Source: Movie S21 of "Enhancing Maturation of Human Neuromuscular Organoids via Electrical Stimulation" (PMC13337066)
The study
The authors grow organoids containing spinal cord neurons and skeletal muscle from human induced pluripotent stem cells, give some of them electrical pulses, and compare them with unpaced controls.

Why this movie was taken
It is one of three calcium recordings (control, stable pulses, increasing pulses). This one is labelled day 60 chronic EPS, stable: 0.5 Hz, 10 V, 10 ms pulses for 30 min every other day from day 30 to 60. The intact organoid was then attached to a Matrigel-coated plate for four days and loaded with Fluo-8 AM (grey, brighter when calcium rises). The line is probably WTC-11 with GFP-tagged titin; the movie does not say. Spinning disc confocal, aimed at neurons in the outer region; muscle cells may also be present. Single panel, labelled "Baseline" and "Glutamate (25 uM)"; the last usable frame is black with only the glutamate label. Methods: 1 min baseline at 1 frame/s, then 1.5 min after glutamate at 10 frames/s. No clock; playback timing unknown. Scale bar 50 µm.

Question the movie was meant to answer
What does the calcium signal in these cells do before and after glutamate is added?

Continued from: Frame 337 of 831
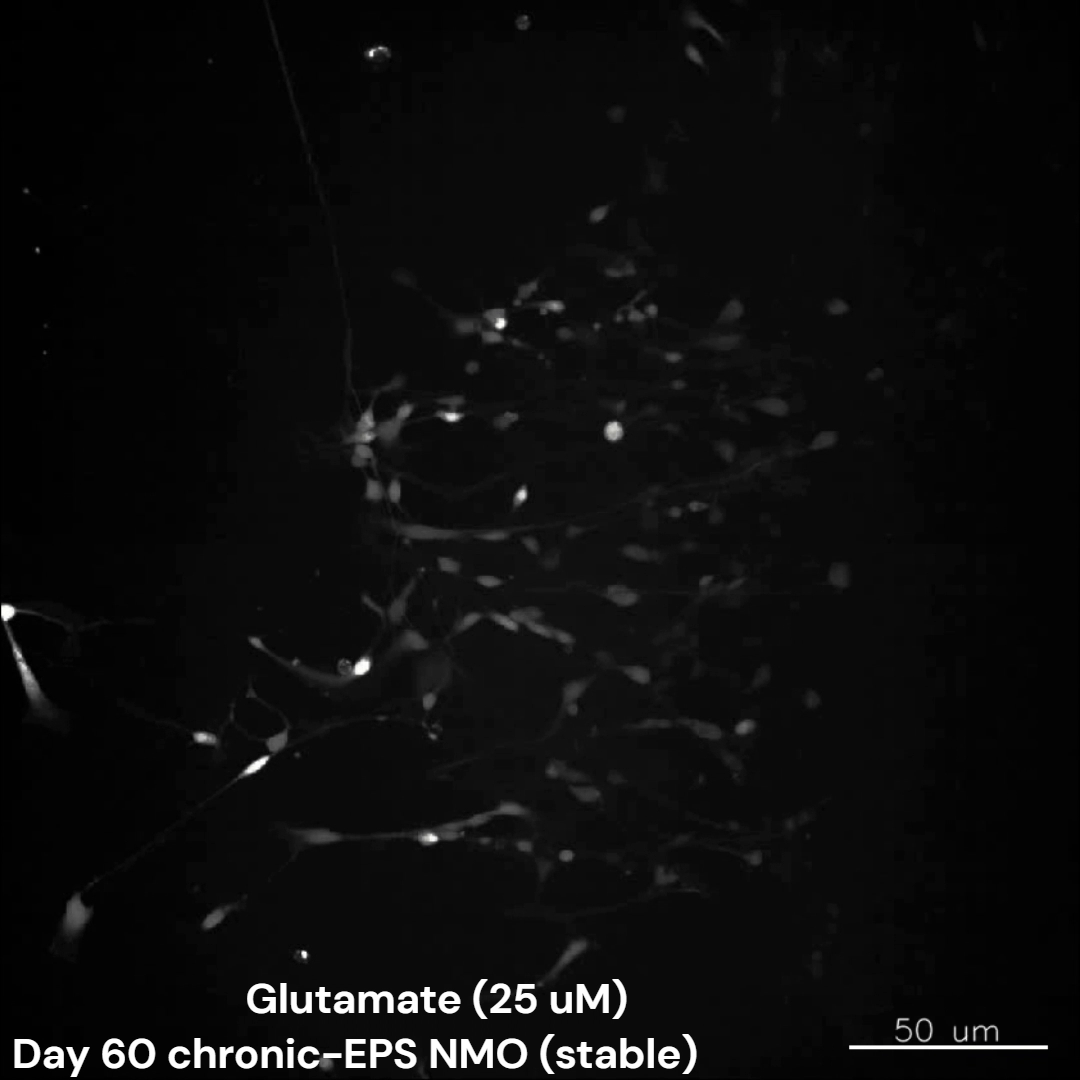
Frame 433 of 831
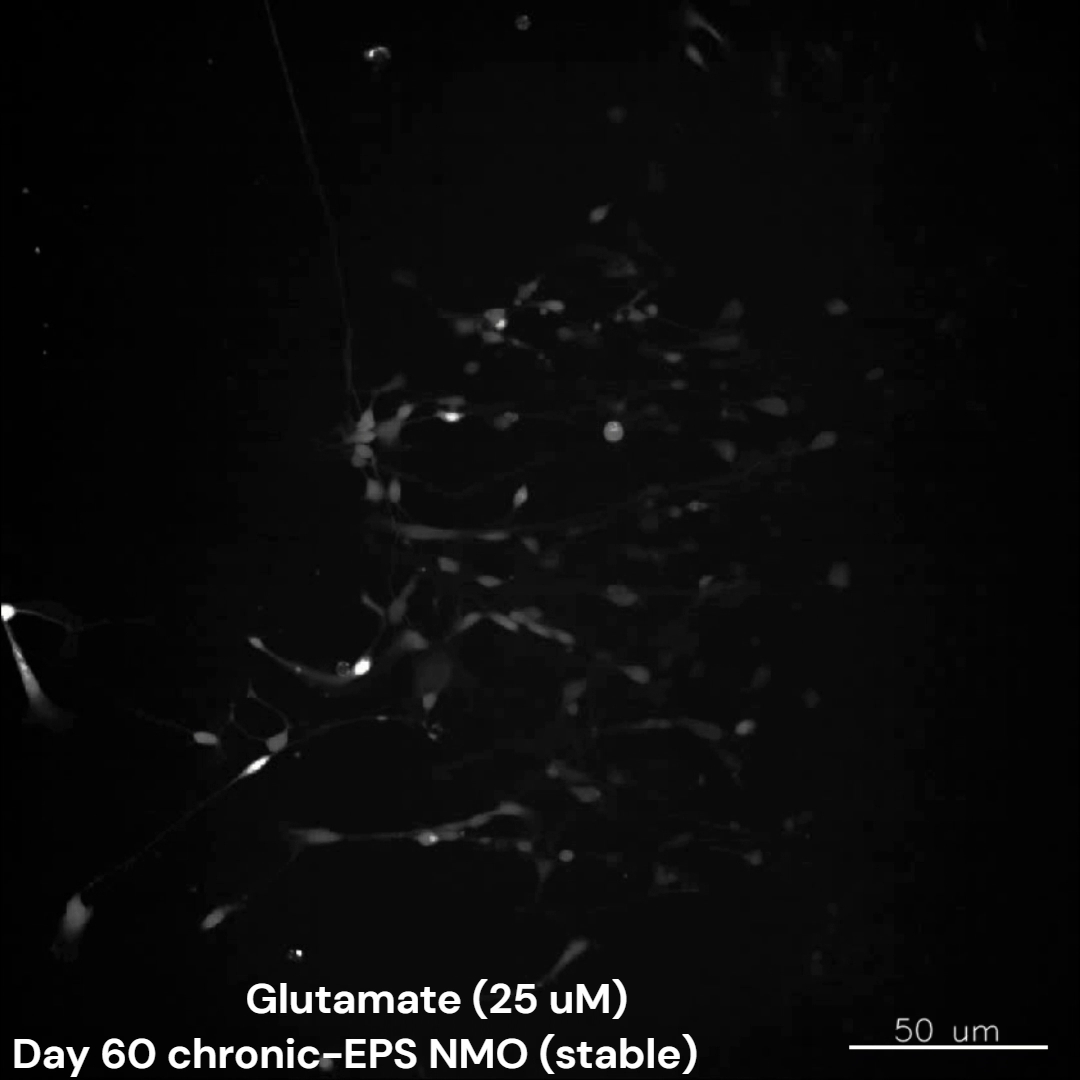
Cells that held calcium through the plateau are now letting it fall. The small tapered cell fades steadily to little more than half its earlier brightness, the round cell follows somewhat later, and the body on the lower shared process, first of the outer cells to respond, also loses about a third. No cell clearly starts a new transient, so the cells are gradually leaving the plateau rather than oscillating.

Glutamate presumably remains in the bath, so pumps and exchangers are probably now outpacing an inflow reduced by receptor desensitisation and channel inactivation. The curved cell's body, the inner spindle cell and the bright cell beside the cluster stay high. Those cells may clear calcium poorly or retain more NMDA-receptor current, but saturated pixels could hide a decline in the first two.

Unresponsive cells lose only a few per cent over the same interval, so bleaching explains little of these falls. In the deeper region the earlier responders keep fading while unresponsive neighbours stay almost level, which points to calcium clearance there too rather than to focus drift alone.

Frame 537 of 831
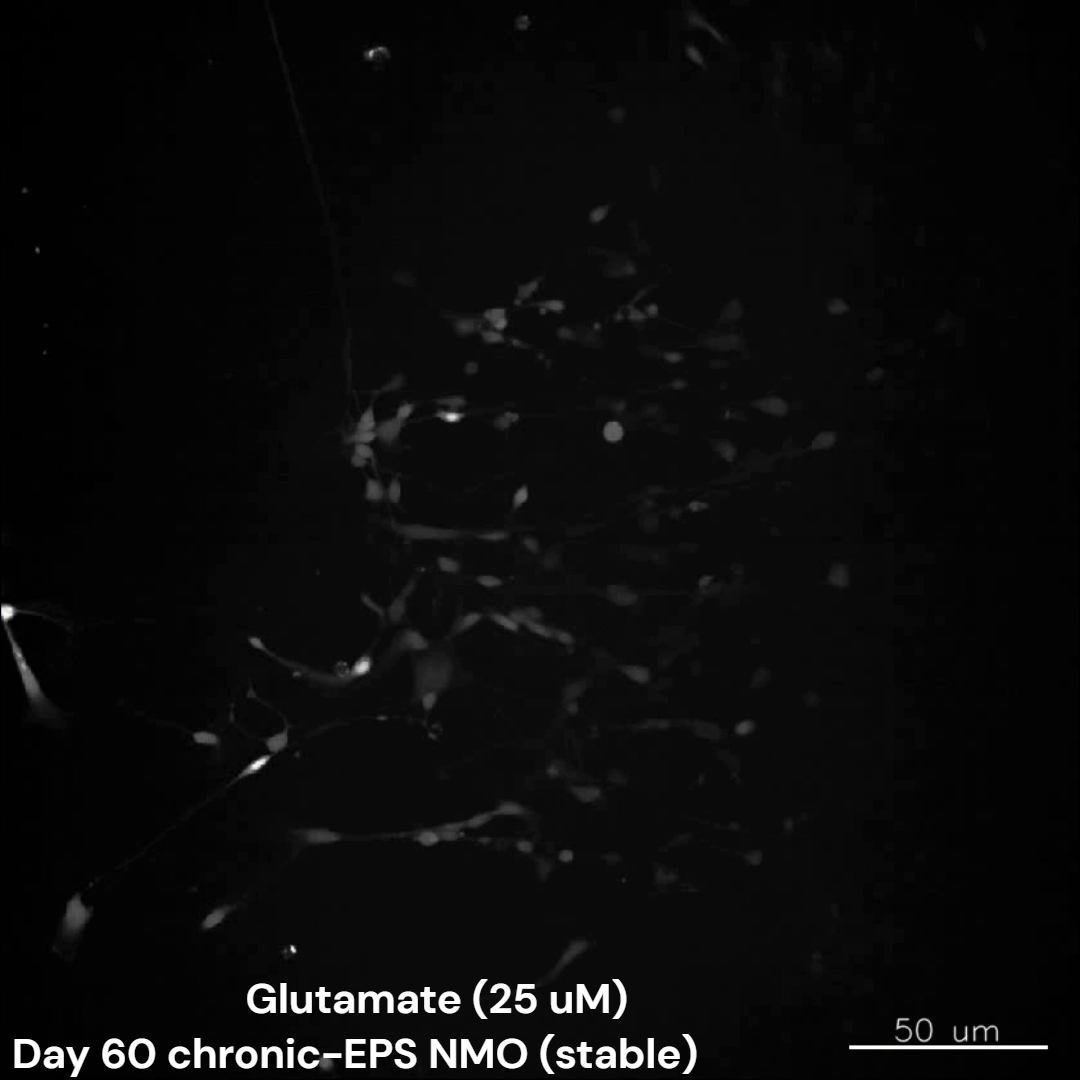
The long-lasting part of the glutamate response is now running down even in cells that had resisted it. The body on the lower shared process fades to near its neighbours' level by mid-interval. The curved cell's body loses its saturated core, and the brightest cell in the upper group dims too. The inner spindle cell and the cell beside the cluster stay bright, though slightly reduced. The round cell finishes its fall early and then, like the small tapered cell, declines only slowly. Calcium extrusion is probably still exceeding a shrinking inflow, with bleaching adding a slow shared loss.

The broad cell does the opposite: it brightens gradually across the interval while its neighbours decline, and it is still bright at the end. It also rose and fell before glutamate and barely joined the main response, so this is probably its own activity, perhaps store release in a non-neuronal cell. A delayed response to glutamate is also possible, and a local change in depth could contribute. No synchronous network activity appears.

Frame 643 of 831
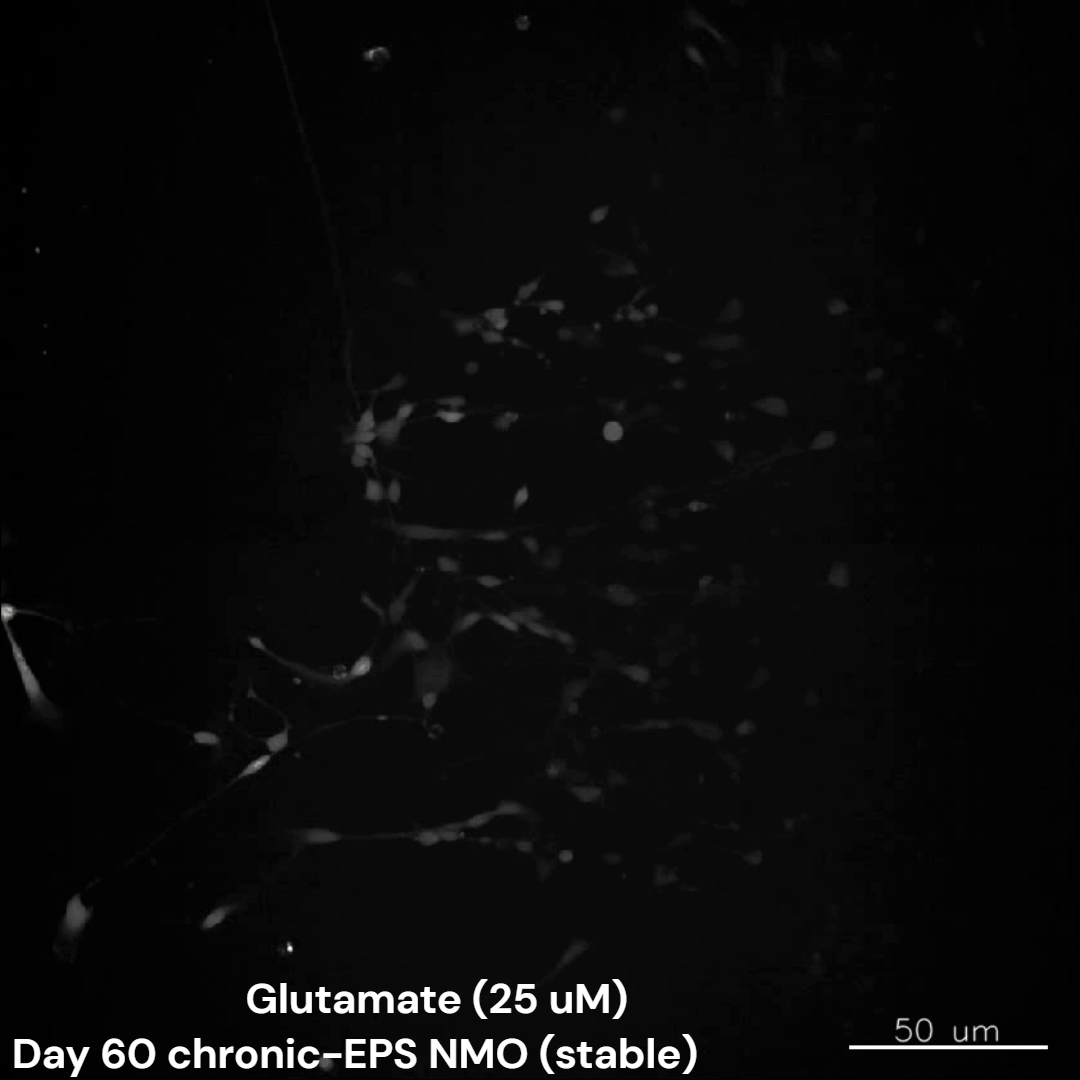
The last strongly loaded cells are now clearing their calcium, so the glutamate response is ending even where it lasted longest. The inner spindle cell, the cell beside the cluster and the curved cell's body all lose about 40% of their brightness, including most of their intense cores. Because their signals now fall well below saturation, their loss can be read more safely: pumps and exchangers are probably outpacing a dwindling inflow. These cells had not permanently lost calcium control, which makes lethal overload from this dose less likely for them.

The very bright edge cell joins them: its body, at or near the recording's ceiling until now, drops by about a third. Unresponsive cells, and the round and small tapered cells, lose only about a tenth to a sixth, so bleaching alone does not explain the larger falls. The edge cell's calcium had therefore probably been raised, not just its dye load.

The broad cell passes its peak and starts to fade but is still brighter than before its late rise. No cell starts a clear new transient, and no synchronous activity replaces the plateau.

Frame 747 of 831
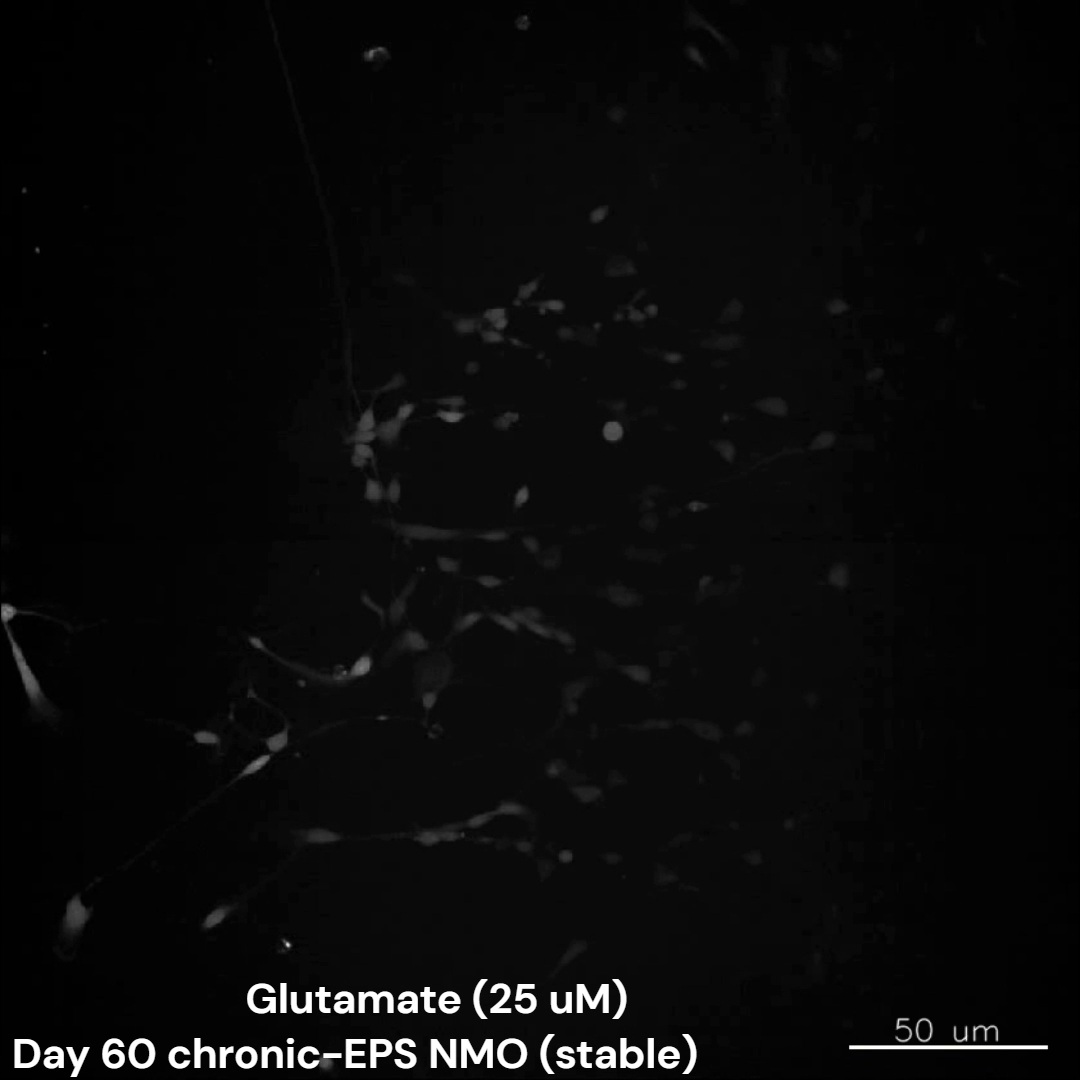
The cells have moved into a quiet late phase, in which little calcium change can be told from fading dye. The inner spindle cell loses the rest of its bright core early in the interval and then levels off or creeps up slightly, and the curved cell's body declines only a little. That levelling is what extrusion would produce as calcium nears a new balance with whatever inflow remains, although this need not be the original resting level. Most responders now dim no faster than cells that never responded, so bleaching can account for this slow, shared loss.

Two cells still stand out. The broad cell keeps fading to less than two-thirds of its level at the start of the interval, so its late rise was a passing event. The edge cell's body also keeps falling, faster than most, as if it is still clearing calcium.

The isolated flashes seen before glutamate have not clearly returned. Lingering glutamate may keep receptors desensitised or sodium channels inactivated, though dimmer dye could hide small events. The attached cells keep their processes, with no obvious swelling or retraction, so acute excitotoxic damage is not apparent; delayed injury cannot be excluded.

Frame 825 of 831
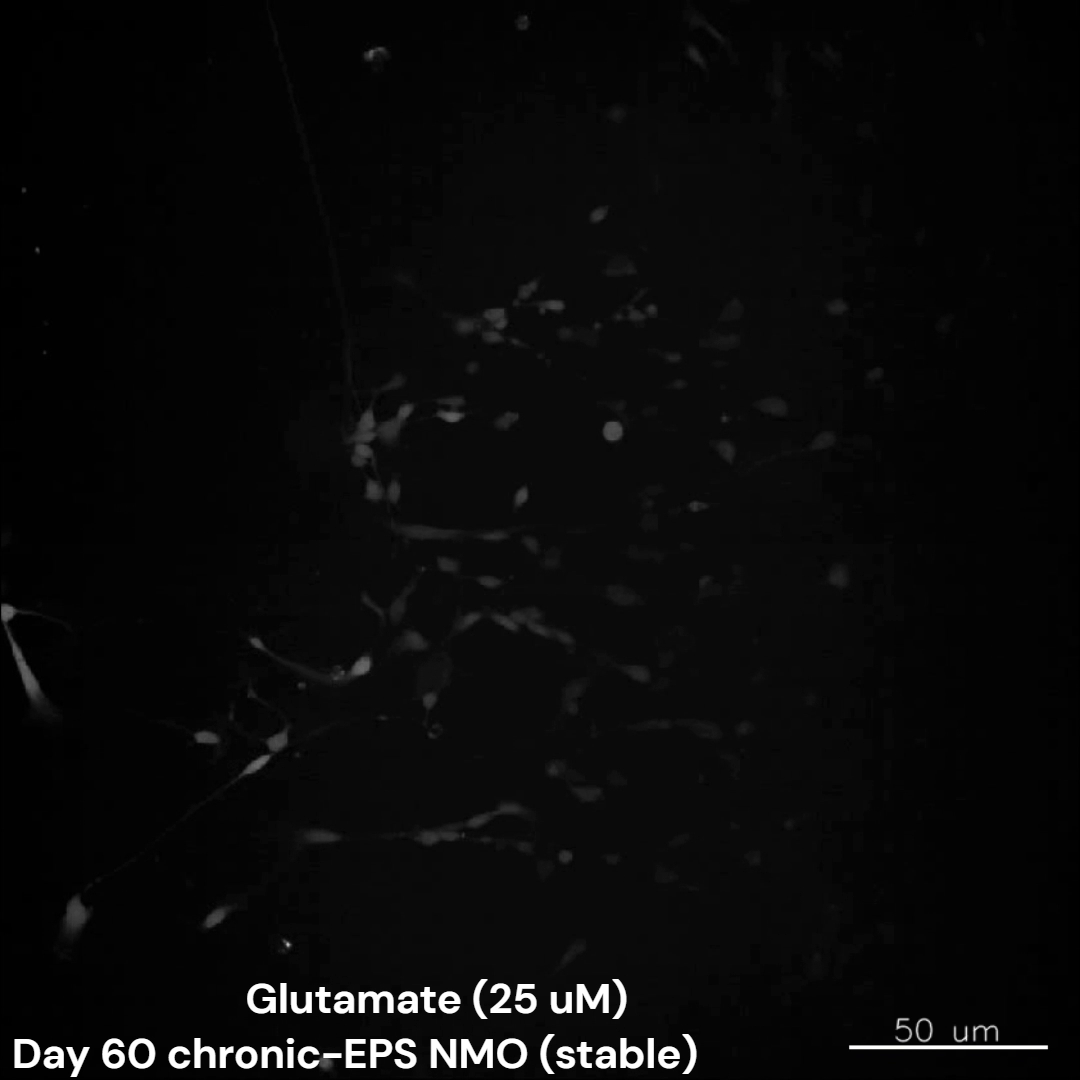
The cells end the recording almost quiet, with one small exception: the inner spindle cell brightens slightly and falls back. The rise is only about a tenth and its partner does not follow, so it looks like a weak return of that cell's own activity rather than a second glutamate response. The curved cell's body, the round cell and the small tapered cell dim slowly, no faster than bleaching would explain. The fine neurite between the spindle pair and the broad cell becomes harder to see, which bleaching, drift or compression explains as well as falling calcium does.

Across the movie, several cells flashed spontaneously before glutamate, many then rose within the same period, and each ran down at its own pace, without visible network synchrony. This suggests that many of these cells carry working glutamate receptors and can still clear calcium. The paper's unpaced and increasing-pulse recordings show the same rise, plateau and run-down, so chronic pacing is not needed for this pattern; one recording each cannot show whether it changes its size. Unresponsive cells have lost roughly half their brightness, so a responder back at its starting brightness may still hold raised calcium.

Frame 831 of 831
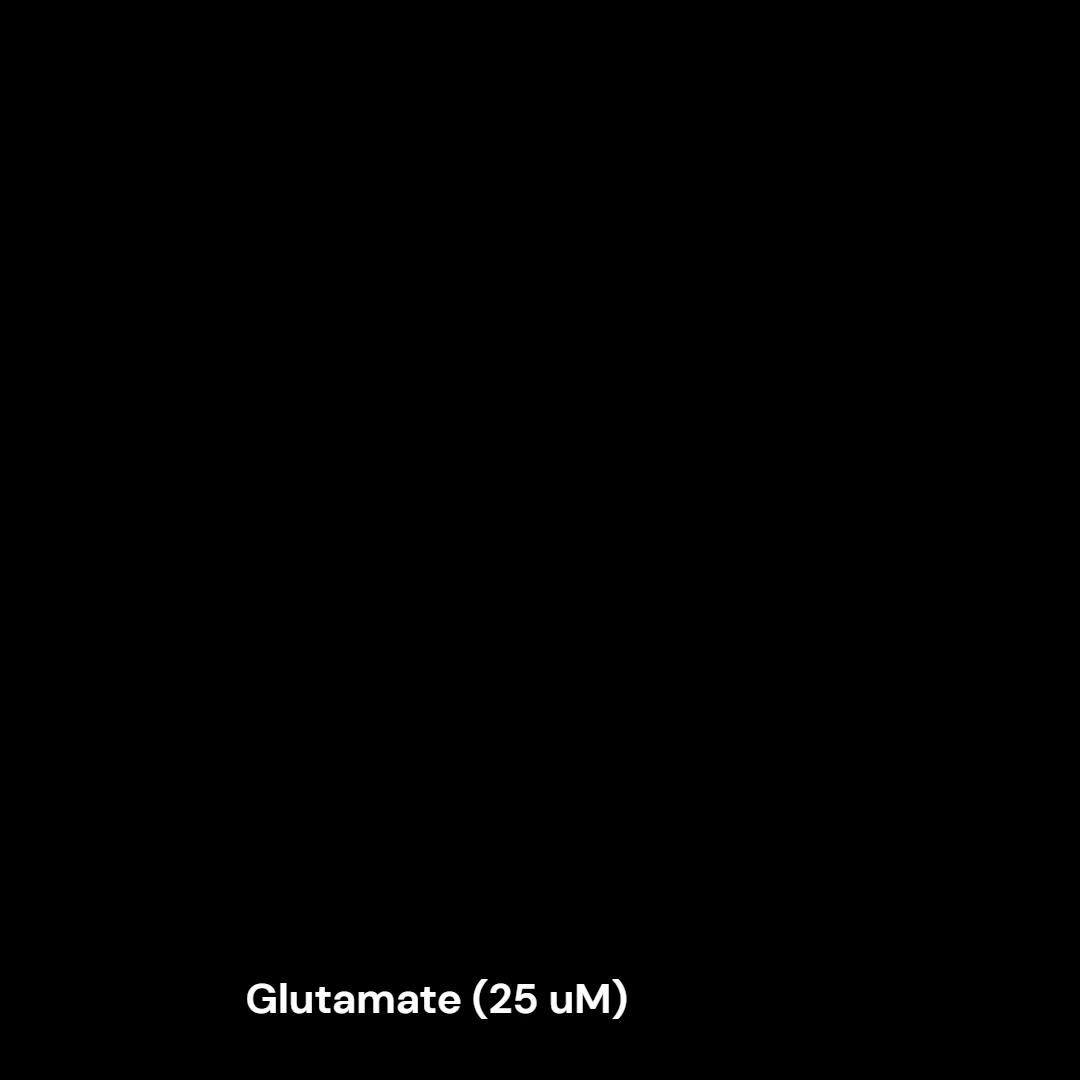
The cells give no further calcium response before the recording ends. The curved cell's body, the spindle pair, the round cell and the bright edge cell hold the same Fluo-8 signal up to the last image of the tissue, and their processes stay in place. The black final frame is the end of the clip, not a collapse of calcium or loss of the cells, because even the scale bar disappears and only the glutamate label remains.

The last visible state is therefore a quiet, nearly level one, probably with extrusion close to balancing whatever inflow remains. The movie stops with no washout or second dose shown, so it cannot tell whether these cells would regain their baseline transients, respond to glutamate again, or suffer delayed injury.

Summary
Neurons keep resting calcium low; glutamate would be expected to open AMPA/kainate and NMDA receptors, depolarise them and bring in calcium, which Fluo-8 reports. No clock is shown, so times are frame numbers. In the baseline (frames 1 to about 113), the body on the lower shared process and a cluster cell flashed repeatedly, the inner spindle cell and the curved cell rose and fell, the broad cell made one slower transient, and the round cell began a slow climb. A scene break at frame 115 preceded the glutamate label (frame 117), when two deep cells were already rising. By frame 143 many cells were rising, staggered. The typical cell peaked near frame 235. From about frame 337 they declined unevenly: the tapered cell by 433, the lower-process body by 537, and the inner spindle, curved, cluster-side and edge cells by 643. From 747 brightness was nearly level, apart from one small rise in the inner spindle cell near 780. Extrusion probably outpaced an inflow reduced by desensitisation and inactivation. Unresponsive cells had lost roughly half their brightness by the end, so bleaching explains much of the late dimming. Frame 831 is the clip ending.

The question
Before glutamate, calcium is low and steady in most cells, with mostly unsynchronised transients in several (frames 1–113). After glutamate, about 60% of measured bodies and process segments rise by at least 30%, hold it to about 337 and then lose it at cell-specific rates (337–747). No synchronous bursting appears. If the post-glutamate part is the whole 1.5 min recording, the peak comes about 15 s after the label; mouse spinal cord neurons given a different glutamate exposure peaked at about 27 s and decayed over about 112 s (PMC3490774). The movie answers the descriptive question clearly for bright, in-focus cells. It does not establish cell identity, the receptors involved or full return to rest, and saturation and bleaching blur amplitudes. Without a vehicle addition, a mechanical contribution remains possible. The unpaced and increasing-pulse recordings show the same rise and run-down in a similar share of cells, so pacing is not needed for the pattern; one recording each cannot test a difference in size.

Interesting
1. Cells sharing the same bath glutamate differ in how long calcium stays high: the deep cells that rise first fade first, the tapered cell falls by frame 433, the inner spindle cell only by 643. This could reflect different NMDA-receptor content or extrusion capacity. Fairly sure of the difference, since unresponsive cells fade far less during these falls; unsure of the cause. Test: AMPA and NMDA blockers with a ratiometric dye, then staining the same cells for neuronal and glial markers.

2. The broad cell rises and falls at baseline, barely joins the main response, then rises slowly to a peak near frame 570 and fades. It may be a glial cell or progenitor releasing stored calcium, as human midbrain stem cells can (PMC5671755). Low to moderate confidence, because a local depth change could contribute. Test: deplete stores with thapsigargin, remove external calcium, and identify the cell afterwards.

3. The long fibre is thrown about 10 µm sideways at the scene break (frame 115), then relaxes to its old line by about frame 167, still anchored at the cluster. A loose fibre in the unpaced recording also shifts at that point, so fluid flow during the addition is the likely cause; elastic tension or the flow stopping may have restored it. The movement is clear; the cause is an inference. Test: controlled vehicle flow, with and without actomyosin inhibition.

